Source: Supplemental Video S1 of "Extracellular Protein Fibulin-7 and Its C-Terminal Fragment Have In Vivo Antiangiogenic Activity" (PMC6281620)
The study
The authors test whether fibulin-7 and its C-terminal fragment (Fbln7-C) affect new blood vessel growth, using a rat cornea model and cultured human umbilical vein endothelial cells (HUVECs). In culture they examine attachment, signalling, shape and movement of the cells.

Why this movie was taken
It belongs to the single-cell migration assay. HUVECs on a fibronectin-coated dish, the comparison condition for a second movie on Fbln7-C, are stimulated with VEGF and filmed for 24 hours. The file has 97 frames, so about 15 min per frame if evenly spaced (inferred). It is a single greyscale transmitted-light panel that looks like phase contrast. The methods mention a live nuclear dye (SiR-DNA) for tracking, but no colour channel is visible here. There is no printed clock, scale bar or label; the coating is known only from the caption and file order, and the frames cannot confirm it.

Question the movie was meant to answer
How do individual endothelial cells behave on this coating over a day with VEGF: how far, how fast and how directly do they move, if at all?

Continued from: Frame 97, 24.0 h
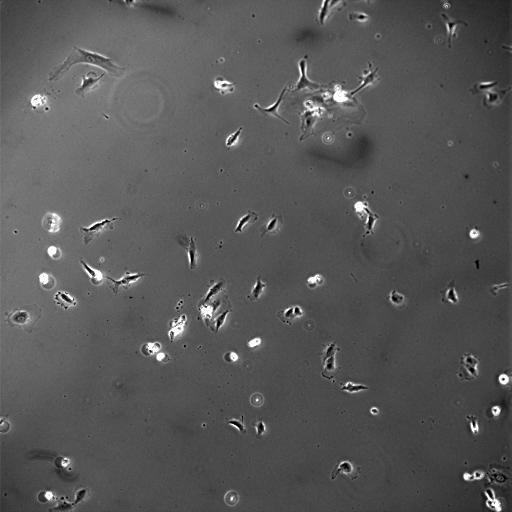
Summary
Sparse endothelial cells crawl by protruding, gripping and contracting, with integrins on fibronectin probably supplying the grip and VEGF the stimulus; neither is visible. Most were attached and polarised at 0.0 h. About ten rounded, divided and respread by 4.5 h, with further clear divisions at 11.2 and 13.2 h. Throughout, cells stretched until one end released, recoiled, then often re-extended along a new axis. Contacts formed and broke just as readily: separate groups met in a branching network at 6.8 h, split by 9.0 h, and joined in the largest network around 13.0 h before losing links by 13.8 h. Weak junctions and adhesions probably failed under myosin tension. The later network's core became a vesicular, probably dying mass, and survivors pulled free by 21.5 h. At 24.0 h, bright rounded bodies and apparent debris were more numerous than at the start, yet many spread cells were still reshaping and no lasting network had formed.

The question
The movie answers partly. Cells on this coating do move, for the full day, but unequally and mostly without direction. Isolated spread cells covered roughly 0.3 cell lengths of path per hour; over 2 h the median net shift was only about a quarter of a cell length, and few exceeded one. The ratio of net shift to path fell from about 0.7 over 1 h to 0.35 over 4 h, so cells turn or backtrack within hours. These figures are rough: outlines also shift when shape changes, and clustered or fast cells are under-sampled. Individuals differ: the cell freed at 9.2 h ended about 3.5 lengths away by 20.2 h, the long-tailed cell at left about one length away after 21 h, and the flat cell at far left scarcely moved from 12.0 to 24.0 h. True speed needs nuclear tracks and a scale. The coating cannot be confirmed here, and this movie alone cannot show an effect of VEGF or Fbln7-C. In the companion Fbln7-C movie only a few cells are still spread at 24 h, so attachment or survival may differ as well as motility.

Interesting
1. Rounding often reversed without division, as in the isolated cell contracted from about 22 h that became one spindle by 24.0 h. Bursts of cortical contraction could reset polarity. The event is clear, the mechanism a guess; image myosin and a nuclear marker, with and without ROCK inhibition.

2. Recognisable divisions cluster early: about ten by 4.5 h, then one probable near 8.0 h and two clear ones by 13.2 h, with none recognised later. Cells may finish cycles begun before the assay, then arrest; the nuclear dye could contribute, since 1 µM SiR-DNA cut mitotic entry by over 40% in RPE1 and U2OS cells (PMC5962532), although the dose here is unknown. Confidence is low, because crowding hides daughters. Count mitoses with and without dye, and add EdU labelling.

3. Viable cells stayed around bright, probably dying bodies for hours, then left (the lower network's core, 21.5 h; the right-edge mass, 24.0 h). Residual adhesion may make dying cells temporary hubs. The departures are clear, death only probable; combine annexin V or caspase reporters with VE-cadherin imaging.

